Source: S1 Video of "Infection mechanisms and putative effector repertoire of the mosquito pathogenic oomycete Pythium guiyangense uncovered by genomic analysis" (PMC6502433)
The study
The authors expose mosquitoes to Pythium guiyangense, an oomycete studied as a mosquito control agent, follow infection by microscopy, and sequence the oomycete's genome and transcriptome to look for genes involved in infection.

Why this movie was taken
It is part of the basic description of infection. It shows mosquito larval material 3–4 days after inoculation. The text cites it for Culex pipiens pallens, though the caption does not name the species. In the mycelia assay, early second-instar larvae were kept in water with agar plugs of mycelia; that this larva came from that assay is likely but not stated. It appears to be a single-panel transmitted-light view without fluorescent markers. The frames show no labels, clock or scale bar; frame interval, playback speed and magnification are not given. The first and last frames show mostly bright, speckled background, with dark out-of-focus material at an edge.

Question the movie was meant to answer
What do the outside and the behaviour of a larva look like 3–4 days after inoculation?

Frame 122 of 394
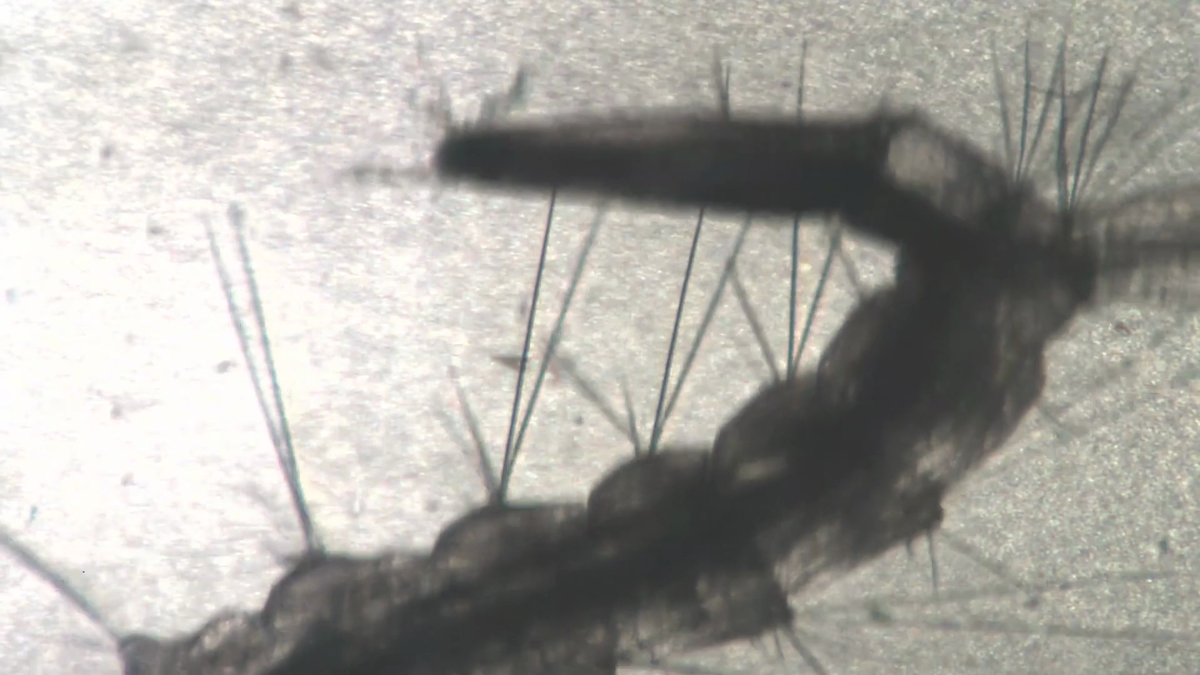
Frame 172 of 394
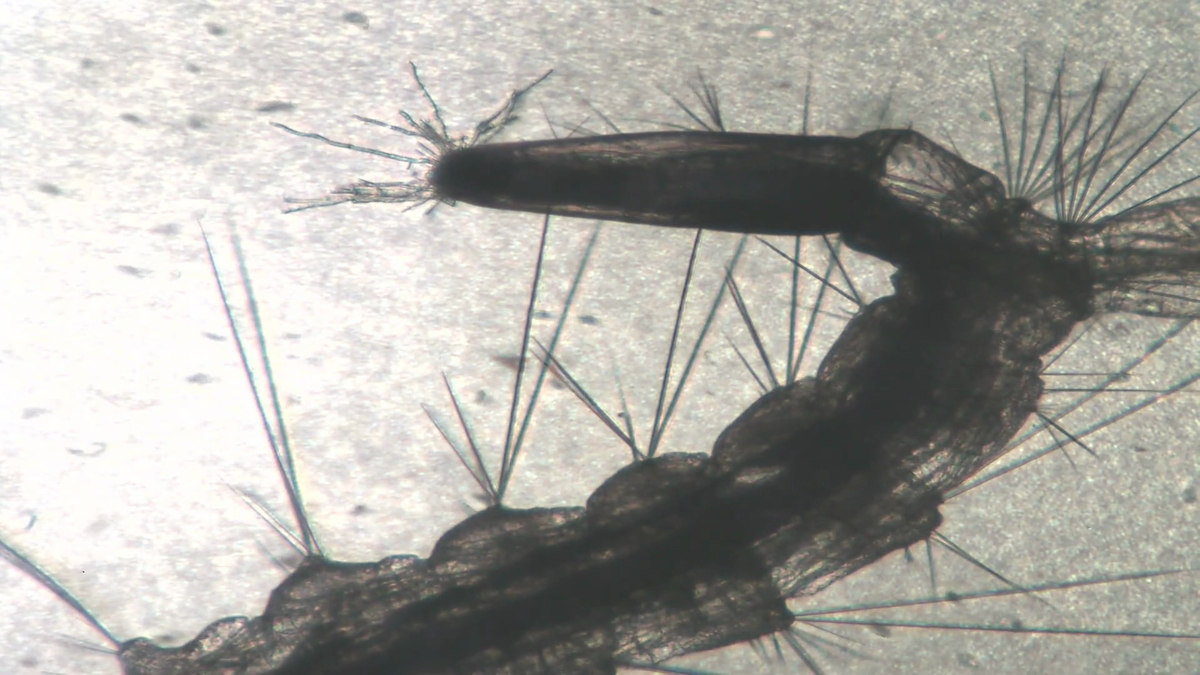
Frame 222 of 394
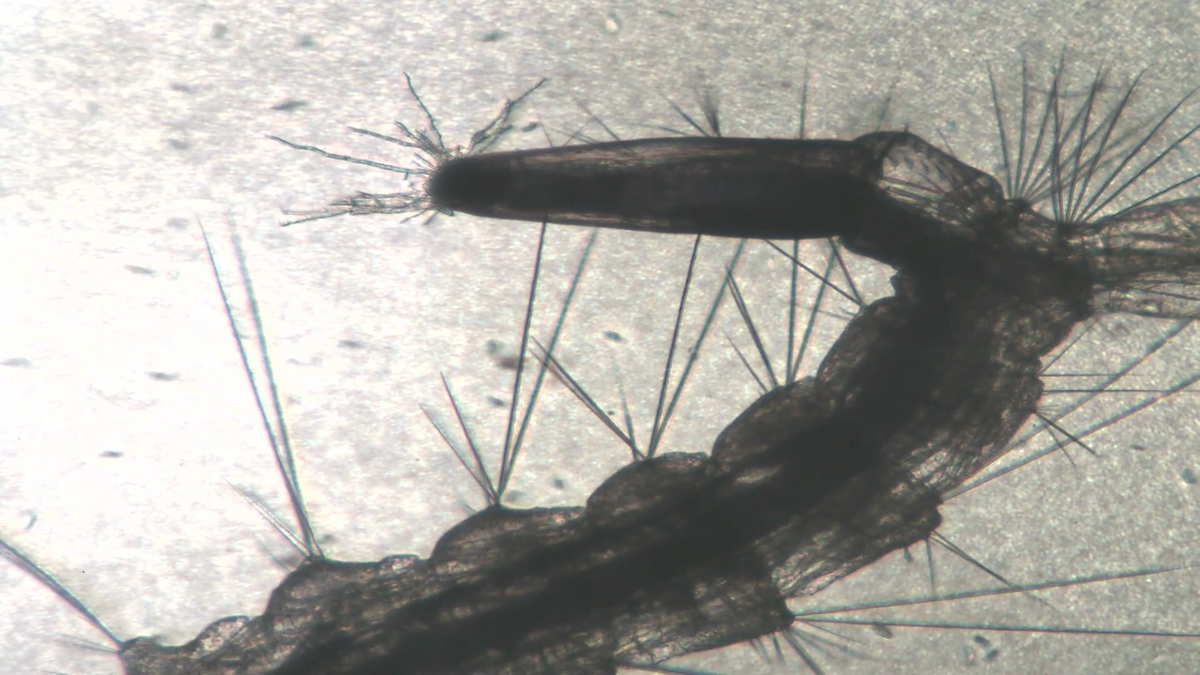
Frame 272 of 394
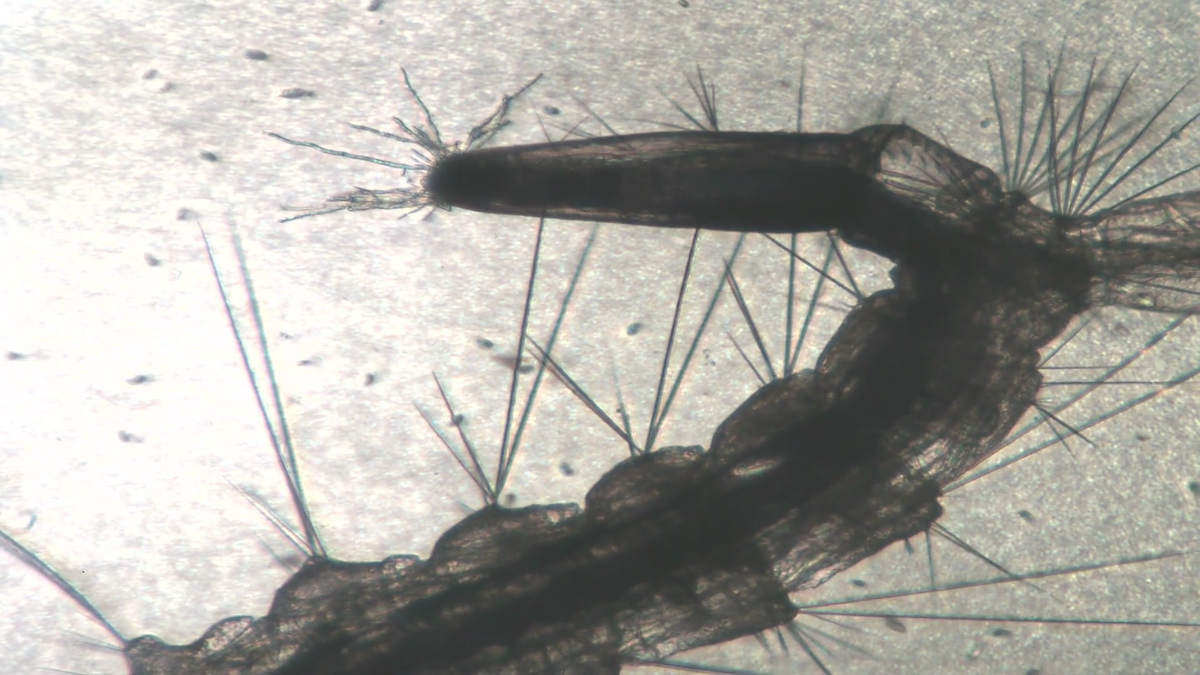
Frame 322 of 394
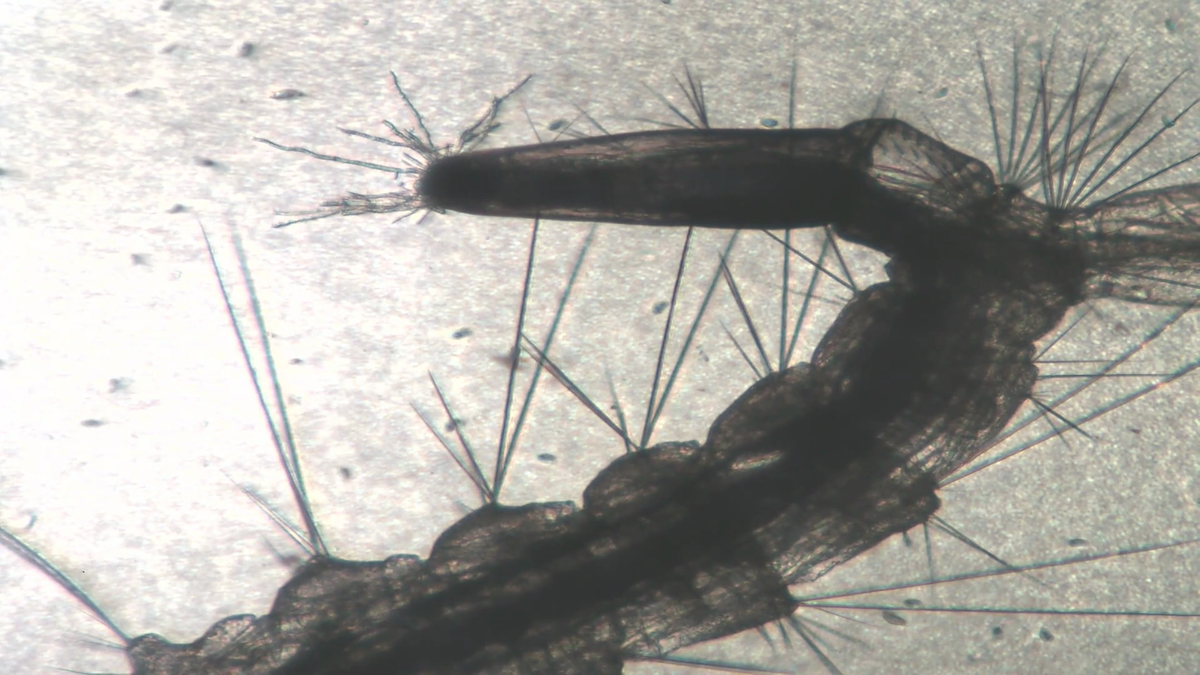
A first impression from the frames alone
Kinked, branched filaments crown the siphon tip while sharply seen abdominal and head cuticle stays bare. Irregular filaments, some with side branches or granular lumps, radiate from the siphon tip and ride with it for about 250 frames. They look unlike the straight, tapering setae in paired or fanned tufts along the abdomen. No similar growth shows on the sharply focused head, thorax or abdomen. Siphon-first growth would make the spiracular opening a likely route in or out, and would threaten breathing before the body is overgrown. The background describes infection only in general. That these are P. guiyangense hyphae is inference; fouled spiracular setae, attached bacteria or epibionts are real alternatives. No elongation is visible, and a still tuft cannot show direction of spread.

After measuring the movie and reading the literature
Water mould tuft on larva's breathing tube
One still-moving mosquito larva carries a tuft of thread-like growth on the tip of its breathing tube while the rest of the body in focus looks clean, and the authors' own caption for this movie already says that mycelia gather there.

What cannot be tested comes first: there is no control larva, stain, section or day series, and the other movie does not resolve siphon tips. So the identity of the threads rests on the authors' label, and their route and order of growth are untested.

A mosquito larva breathes through a tube, the siphon, at its tail end. In the one larva filmed, the siphon tip carries long irregular threads, lumpy bundles and short rods. On checked traces, 5 of 5 threads are more kinked (0.8-2.6% of length) than 5 of 5 body bristles (0.2-0.7%), though the margin is narrow. My earlier traces were faulty and are withdrawn. Width does not separate the two. The tuft swings with the siphon, so it is attached; two of three thread patches keep a good match and the long thin one does not. Nothing grows during the shot. No tuft shows on the focused outline of head, thorax or abdomen, but dark tissue could hide growth, the anal papillae are mostly out of frame, and two front hairs carry small beads.

The caption of this movie settles the matter of novelty: "Accumulated mycelia were visible on the larva breathing tube while the larvae could still move at 3-4 dpi". The observation is the declared content of the movie, which the first reader's background had left out. I take the threads to be mycelium of the inoculated water mould at about 85%; snagged pieces of mycelium would look the same, and some short rods may be normal bristles.

The reading that growth starts at the siphon, or that the spiracle is a route in or out, is not supported. One larva at one time gives no order. The paper's other picture of an infected larva has its large tuft at mid-abdomen with a largely clean siphon, so only 1 of 2 pictured larvae shows a siphon tuft. The paper names the cuticle and the gut as routes.

Relatives show the same liking for this site. Leptolegnia chapmanii has abundant outer mycelium especially around the siphon at 48 hours, after early invasion through the gut, so a siphon tuft need not mark the entry point. Pythium thermoculicivorax was densest at the siphon and head of wild larvae.

What is left as new is the contrast with a body showing no tuft, in one larva. The finding is sound, ordinary and already reported; I score it low.

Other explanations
1. Mycelial fragments snagged on the siphon valve rather than growing from an infection: still P. guiyangense, about one third of the 85%. For: loose short rods and lumpy bundles; the mycelia assay kept larvae with agar plugs of mycelia. Against: many threads radiate from one tip. Not separable here, as no growth is seen.
2. Other epibionts (filamentous bacteria, Amoebidium-like thalli): about 10%. For: short straight rods; no stain. Against: long bent bundled threads and known inoculum.
3. Normal valve setae with debris as the whole account: about 5%. For: overlapping widths and some straight rods. Against: kinks in 5 of 5 traced threads and compound bundles.
4. Optical artefact or dust: under 1%; the tuft moves with the siphon while fixed specks do not.

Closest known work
PMC6502433 (opened in passages; source): same movie, same statement.
PMC13304479 (opened in passages), nearest independent paper: Leptolegnia chapmanii in Aedes aegypti, abundant external mycelium at 48 h 'especially around the siphon', after early invasion through the gut. Same site and look; different oomycete and host.
PMC10971675 (opened in passages): Pythium thermoculicivorax on wild larvae, densest at siphon/anal segment/pecten and head. Same genus and site; cysts rather than a thread tuft, head affected too.
PMC4936676 (opened in passages): Metarhizium blastospores adhere almost anywhere with no apparent siphon blockage; a contrast.
Left as new: only the contrast with a body showing no tuft, in 1 larva.

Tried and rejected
Phase correlation of the body locked onto fixed specks; replaced by template matching. Width failed to separate threads from setae. First two rounds of kink traces had bad endpoints or jumped between hairs; replaced by overlay-checked traces. S2 siphon tips unresolved. A search for Amoebidium-type epibionts found no comparable open paper.

